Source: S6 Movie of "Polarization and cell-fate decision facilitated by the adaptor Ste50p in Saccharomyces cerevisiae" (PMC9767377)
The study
The authors expose Saccharomyces cerevisiae cells to mating pheromone (α-factor) and follow single cells by time-lapse microscopy. They ask where GFP-tagged Ste50p is found, how much of it there is, and how this relates to growth of the mating projection, called a shmoo.

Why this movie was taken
It follows cells expressing a GFP-tagged mutant Ste50p, R296G (arginine 296 changed to glycine in the RA domain), for comparison with cells carrying wild-type Ste50p-GFP. Earlier work linked this mutation to altered pheromone signalling. The study's strain is ste50Δ bar1Δ with Ste50p-GFP supplied from a low-copy centromere plasmid; the mutant was probably expressed in the same way. Left panel: DIC, showing cell shape. Right panel: epifluorescence, green, showing the mutant Ste50p-GFP. The panels carry no labels. The time-lapse experiments are described as one image every 10 min for 8–12 h after pheromone addition; the exact timing, pheromone dose (2 µM in most experiments) and scale of this file are not given.

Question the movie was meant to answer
How do cell shape and the distribution of the mutant Ste50p-GFP behave over time in pheromone?

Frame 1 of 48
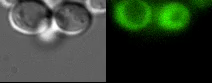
The yeast cells are still rounded and show no shmoo, with the mutant Ste50p-GFP spread through the cytoplasm rather than gathered at one site on the cortex. In each of the two main cells the protein is missing from a rounded interior region, most likely the vacuole, which leaves a broad ring in the left cell. That band is too thick to be plasma membrane alone, though epifluorescence blur could hide a weak membrane pool. The right cell is brighter, perhaps because plasmid copy number varies between cells. A small out-of-focus body between them may be a bud or another cell.

From other work, α-factor binds the receptor Ste2p and frees Gβγ, which recruits the scaffold Ste5p and helps activate Cdc42p at the cortex. Ste20p then triggers the Ste11p–Ste7p–Fus3p/Kss1p kinase cascade, arresting cells in G1 and directing secretion and wall growth into a projection. Ste50p binds Ste11p through its SAM domain, while its RA domain helps link it to the membrane through partners such as Cdc42p and Opy2p. R296G alters that RA domain, so the movie tests whether the mutant protein still polarises and whether projections form and persist. If these cells are bar1Δ, they cannot degrade the pheromone through Bar1p, so the stimulus should last.

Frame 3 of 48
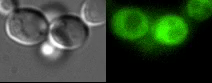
The cells have not yet polarised: both remain ovoid with no projection, and the mutant Ste50p-GFP is still mainly cytoplasmic. In the right cell, though, the protein is now unevenly spread. It has brightened into a broad crescent on the side facing the left cell, while the opposite side is dimmer. That dimmer area matches a smooth, rounded compartment in DIC, probably the vacuole, so the likeliest explanation is that the vacuole has shifted or enlarged and left a thicker layer of cytoplasm on one side. Recruitment to a polarity site by Cdc42p would more likely give a tight cortical cap, but an early, blurred one cannot be excluded. A crescent that persists and precedes outgrowth there would favour polarisation.

The left cell keeps its vacuolar gap and its overall signal is essentially unchanged, so the roughly one-fifth rise in the right cell is not a change in illumination of the whole field, although focus could still differ between the cells. The small body remains out of focus, with faint haze near it, so whether it is a bud is still unresolved.

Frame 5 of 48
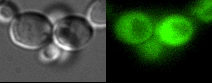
The small body in the cleft between the two main cells is most likely a growing bud that is now filling with cytoplasm. It widens over these frames and gains a diffuse mutant Ste50p-GFP signal, almost as bright as the left cell's. In other work, cells past Start when pheromone arrives resist arrest and finish that division first, which could explain budding here. The mother is unclear because no neck is visible, and a separate cell coming into focus remains possible, since the body's DIC contrast also changes.

Neither main cell has formed a projection. In the right cell, the protein-rich region persists and brightens, but stays a thick wedge beside the smooth, dim compartment. Its breadth supports cytoplasm displaced by the vacuole rather than a tight Cdc42p-type cortical cap. The brightening may reflect more protein, or focus. The left cell stays cytoplasmic around its vacuolar gap, which blurs briefly and returns, so its distribution has not lastingly changed.

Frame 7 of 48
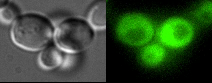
The small body in the cleft keeps enlarging, most likely as a bud whose growth continues despite pheromone. Its rounded outline widens in DIC, and mutant Ste50p-GFP fills it without a clear vacuolar gap. It is now brighter than the left cell despite being smaller, which tentatively favours the brighter right cell as its mother, since mother and bud would share cytoplasm through the neck. No neck is visible, however, and part of the brightening is probably the body coming into focus, so a separate cell is still possible.

Neither main cell has started a projection. In the right cell, the protein-poor compartment is now distinctly round and surrounded by labelled cytoplasm, with the bright wedge ending at its edge. This strengthens the reading that a vacuole is displacing cytoplasm, although signal saturation in the wedge could hide a cortical pool. The left cell's gap shifts within the cell, as a mobile or remodelling vacuole would, and no cortical patch forms.

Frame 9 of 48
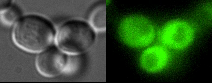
The bud-like body keeps growing and now looks like a small cell with its own vacuole. A rounded protein-poor compartment appears inside it and enlarges, while mutant Ste50p-GFP fills the surrounding cytoplasm, thickest on the side opposite the compartment. In other work, Myo2p carries part of the mother's vacuole into the bud, which could be its source, although an existing vacuole coming into focus would look similar. The body is now about as bright as the right cell, which fits shared cytoplasm but does not prove it, since no neck is visible.

In the right cell, the bright region swings to a new side as the vacuole moves, then partly swings back and becomes less intense. Movement alone does not rule out polarity, because Cdc42p sites in pheromone-treated cells can appear, vanish and relocate before settling (PMC10569529). However, this region is broad, reaches deep into the cell and always lies opposite the vacuole, so displaced cytoplasm is the stronger reading. The left cell loses its clear vacuolar gap, through fragmentation, movement or focus. Neither main cell has begun a projection.

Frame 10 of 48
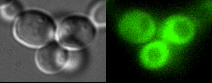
The vacuoles appear to keep rearranging, and the mutant Ste50p-GFP fills whatever cytoplasm they leave. In the right cell, the round protein-poor compartment now sits toward the side away from its neighbours. The protein has brightened again into a broad wedge facing the left cell and the small cell. The wedge reaches from the cell edge to the compartment's border, as displaced cytoplasm would, though its return to roughly the same side means a cortical pool hidden within it cannot be ruled out.

In the small cell, the compartment is now more central and the labelled cytoplasm forms a more even ring. The ring is still slightly denser toward the right cell, but only about half as lopsided as before, so the earlier thickening followed the vacuole more than any cap. The cell is still growing, by about a tenth in area in this one interval, and its average signal now slightly exceeds the right cell's. The left cell regains only a faint, off-centre dim area, perhaps its vacuole returning to focus.

None of the three cells shows a projection, so any pheromone-driven polarisation has not yet become directed wall growth.

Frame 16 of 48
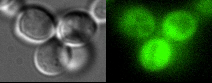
The small cell now clearly holds the strongest mutant Ste50p-GFP signal and has stopped growing for the moment. Its area rises by about a quarter, mostly by frame 14, and then levels off, as expected if a bud or newborn cell has completed its expansion, though focus affects such outlines. Its ring closes as the central protein-poor compartment disappears, and the protein then lies densest in a broad region toward the right cell and the adjoining out-of-focus body. This bias is present by frame 13 and is sharply bounded in this frame. Because it reaches deep into the cell interior, rearranging vacuoles pushing cytoplasm aside explain it better than a cortical cap, although saturation and haze from the right cell could hide or mimic one.

The right cell dims overall and no longer matches the small cell, which weakens the earlier suggestion that they share cytoplasm; they may be separate or already divided. The left cell dims too, while its DIC rim thickens, so focus drift or bleaching could explain some of this difference rather than protein synthesis or loss. In the right cell, the labelled wedge softens and re-forms opposite a less distinct vacuole.

No cell has formed a projection, so pheromone-directed wall growth is still not visible.

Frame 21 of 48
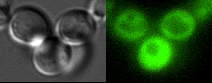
The mutant Ste50p-GFP still follows the cytoplasm rather than settling at a polarity site. In the right cell, its wedge alternates with a closed ring and then flattens into a thin, dimmer ring around a large protein-poor compartment. An enlarged or recentred vacuole squeezing cytoplasm against the cortex explains this best. Polarity sites can themselves dissolve and re-form in pheromone (PMC10569529), but they are local cortical spots rather than wedges matching a moving gap; a weak, uniform membrane pool would still be blurred into such a ring.

The small cell stays rounded and barely grows through frame 20, so it has not begun directed wall growth. Its compartment reappears and migrates until the vacuole sits on the side facing the other two cells, and the protein-dense side swings away with it.

The left and right cells lose contact, and the left cell then shifts or rolls against the small cell just as DIC contrast changes across the whole field, so a disturbance or refocusing probably contributes. Its angular corner probably reflects packing; the bright DIC patch at the new contact may be overlap, tilt or the new focal plane, and no Ste50p cap accompanies it, so this is not convincing shmoo growth. No projection is evident.

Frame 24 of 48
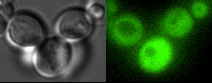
The mutant Ste50p-GFP still redistributes with the cytoplasm. In the left cell, a protein-poor centre clears and widens into a round compartment, leaving a fairly even ring, as a vacuole enlarging or coming into focus would. The right cell does the reverse: its thickened crescent gives way to a nearly uniform fill as internal DIC texture appears, suggesting vacuole remodelling or a different focal plane. The small cell keeps its vacuolar gap and strongest signal. None shows a stable cortical cap.

The bright DIC patch between the left and small cells now spreads into a hazy lobe beyond their outlines, so my explanation of simple overlap or tilt is weaker. It may be an out-of-focus bud or projection, but its parent is unclear and no distinct Ste50p-GFP signal marks it.

Beside the right cell, a small round body sharpens and shows labelled cytoplasm. It could be a bud or a neighbour entering focus; no neck is visible. There is still no clear in-focus shmoo.

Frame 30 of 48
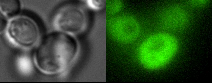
The once-small cell is now the largest of the three, and it has begun to grow along one axis. It changes from nearly round to a blunt oval, becoming almost a fifth longer while its width hardly changes, and in DIC the shoulder facing away from the left cell advances while the rounded rear stays nearly in place. Early pheromone-directed wall growth fits this better than isotropic expansion, which should also have widened the cell, although it has no narrow tip and some rolling could contribute.

Mutant Ste50p-GFP forms no cap at that shoulder. As signal saturation eases, the vacuolar gap shifts, briefly seems to divide, becomes central, and then lies toward the broadening side. The protein fills the cytoplasm around it, so growth there is occurring without visible Ste50p enrichment.

The hazy lobe beside the left cell now resolves as a separate, unlabelled out-of-focus body whose distance from the cell fluctuates, so my suggestion of a projection is unlikely. The right cell blurs and dims together, favouring focus drift over protein loss. Its small labelled neighbour enlarges through frame 28 while staying against it, as a growing bud would, then shifts slightly outward and leaves focus; no neck is visible, so its parent remains uncertain.

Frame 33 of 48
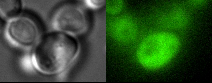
The largest cell keeps extending its shoulder, but the mutant Ste50p-GFP does not settle at this growth site. The cell lengthens by about 8% along its oval axis while widening by about half that proportion. Most of the gain lies at the shoulder, which advances while the rounded rear stays nearly in place, and in DIC the flank behind it straightens. This favours broad, weakly focused polar wall growth over general swelling, though no narrow tip has formed and a small tilt could contribute.

The protein briefly forms a dense wedge at the shoulder as a broad protein-poor band crosses the cell. It then spreads again around a compact central gap, which finally becomes faint and lies nearer the opposite side. A remodelling vacuole pushing cytoplasm aside explains this better than recruitment by Cdc42p, because the wedge fills the whole end of the cell rather than a cortical spot; its brevity alone would not decide, since polarity patches can be brief. Granules shifting in DIC also suggest a mobile interior.

The unlabelled body now abuts the largest cell, so the bright rim there is more likely overlap or tilt than new wall. The left and right cells remain without projections, and their softer, dimmer signal fits focus drift or bleaching.

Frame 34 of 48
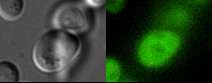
The left cell has come loose and left its place beside the largest cell within one frame interval, far too fast for growth. Other neighbours on that side are displaced in the same step, so flow or a disturbance is likelier than lysis or Brownian drift of one cell. A labelled cell now at the lower edge is brighter than the left cell was, which favours a newcomer, though a new focal plane could also brighten it. The clean separation argues that the left cell was only touching the largest cell, not joined by a bud neck. The unlabelled body has gone too, and the largest cell's wall there is now a thin, smooth rim, supporting overlap rather than new wall as the source of the earlier brightness.

The largest cell keeps its blunt, slightly tapered oval without its former neighbour, so contact with the left cell was not holding that shape. Its mutant Ste50p-GFP again surrounds a faint, more central gap, probably the vacuole. The signal is about 15% lower, but it falls in one step with the surrounding haze and the right cell, so it need not mean protein loss. No cap marks the shoulder, which has not sharpened into a clear shmoo tip. The right cell stays alongside, still blurred and dim.

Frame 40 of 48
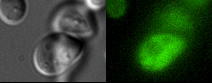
The largest cell continues to grow mainly toward one end, most likely as a broad, blunt shmoo, but slowly. It lengthens by about 5% without widening, less than half the rate seen before its neighbour left. Its rounded rear holds its outline while the shoulder's flank straightens into a taper. The cell may also shift slightly, but a shift alone would not lengthen it. Secretion and wall synthesis focused by Cdc42p and actin cables probably drive the extension, although neither is imaged.

Mutant Ste50p-GFP enters the projection without forming a tip cap in any frame. The probable vacuole changes position but stays mostly toward the rear, leaving labelled cytoplasm at the front. By this frame the protein is brighter along the flank and rear than at the tip, so cytoplasmic filling explains it better than recruitment.

The right cell develops a similar corner beside its neighbour, suggesting a second blunt projection, but blur prevents localising its Ste50p. The labelled cell at the lower edge left abruptly, probably by drift.

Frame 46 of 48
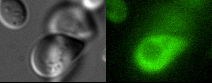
The largest cell now has a clearer shmoo: the advancing end narrows into a blunt, pear-shaped tip while the rear stays broad and round. This supports pheromone-directed wall growth over general swelling. The tip stays beside the right cell while the rear edge shifts gradually away and the cell lengthens by about 6%, so the cell may be pushing itself backward as it extends, although rear expansion or drift could contribute.

Mutant Ste50p-GFP extends into the projection but builds no tip cap, not even for a single frame. From frame 42 the probable vacuole forms a larger, clearer gap in the rounded body, most extensive at frame 44, and labelled cytoplasm fills the neck and tip around it. The protein finally forms a ring that is brighter at the rear than at the tip, so the front-heavy look at frame 44 reflected vacuole position. A weak tip pool could still be hidden by blur. DIC granules, possibly lipid droplets, keep moving.

The right cell keeps its corner but does not visibly extend it, and its dimmer, blurred signal cannot be interpreted. The labelled cell at the upper edge remains ovoid, with no visible projection.

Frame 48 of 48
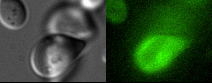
The largest cell keeps its single blunt shmoo as the movie ends. Any further tip advance is too small to separate from a slight shift of the cell, as expected if the wall is extending slowly. The rear no longer moves steadily backward, so my idea that the cell pushes itself away gains no support here.

Inside, the probable vacuole changes faster than the wall. Its round gap persists at frame 47, then becomes a fainter oblique band at frame 48, while mutant Ste50p-GFP is densest in a broad patch along the flank, well behind the tip. A reshaping or tilting vacuole displacing cytoplasm explains this best, and there is still no tip cap.

The neighbours show no new projection. In this cell, then, polarised growth came late and proceeded without visible lasting Ste50p enrichment, though blur could hide a weak pool. Whether R296G causes the delay, blunt shape or diffuse distribution requires the wild-type comparison.

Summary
In budding yeast, α-factor signalling through Gβγ, Cdc42p and a MAP kinase cascade should arrest the cell and focus wall growth into a shmoo. Here that growth came late. If images were 10 min apart, frame 48 is about 7.8 h after frame 1. Early on (frames 1–9, to about 1.3 h), two ovoid cells showed no projection while a small rounded body grew beside them, possibly a bud. It roughly tripled in area between frames 5 and 14, then paused until about frame 20 (3.2 h), by which time it was the brightest cell. Through frame 24 (about 3.8 h), mutant Ste50p-GFP filled the cytoplasm around probable vacuoles, and its bright wedges and rings shifted as these rearranged. From about frames 26 to 33 (4.2–5.3 h), this cell extended mainly at one shoulder, becoming over a quarter longer than at frame 24 with little widening. The left cell detached at frame 34, probably by flow. Slower extension then gave a pear-shaped shmoo by frame 46 (about 7.5 h). Mutant protein entered the projection without forming a visible tip cap.

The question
The movie answers this partly. One cell changed from round (to about frame 24) to a blunt, one-sided oval (frames 30–34), then a single tapered shmoo (frames 40–48). A neighbour gained only a blurred corner. Mutant Ste50p-GFP stayed mainly cytoplasmic, shifting with the probable vacuole. No frame from 27 onward showed a local spot at the growing end, and the tip became dimmer than the cell body. In companion movies of the study, presumably of wild-type Ste50p-GFP, a projection is clear within roughly the first 10–16 frames and small bright tip patches appear, in some frames only. So slow polarised growth can proceed here without visible tip enrichment. Epifluorescence blur, earlier saturation and sparse sampling could hide weak or brief recruitment. With one clear shmoo and no matched wild-type cell in the same field, the movie cannot show that R296G causes the lateness, bluntness or diffuse distribution.

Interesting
1. The small body grew, paused while round, and only then elongated. It may be a bud finishing a division begun before arrest, and its late shmoo may reflect its age or size rather than the mutation. Confidence is low to moderate because no neck was seen. A second small body also enlarged beside the right cell around frames 22–28, so arrest may have been incomplete. A septin marker and Whi5p reporter, with known pheromone timing, would test this.

2. The probable vacuole repeatedly reshaped faster than the wall and lay mostly toward the rear during later projection growth. It may leave the front free for secretory traffic, or simply fit only the wider body. Confidence is moderate for the rearrangement and low for function. Vph1p-mCherry z-stacks and vacuole-inheritance or fusion mutants could separate these.

3. The shmoo and its neighbour's corner formed beside each other along their contact. Contact, packing or a shared local cue could bias polarity, but chance is possible. Confidence is low. Comparing isolated and touching cells in uniform pheromone, with a Cdc42p activity reporter, would test it.

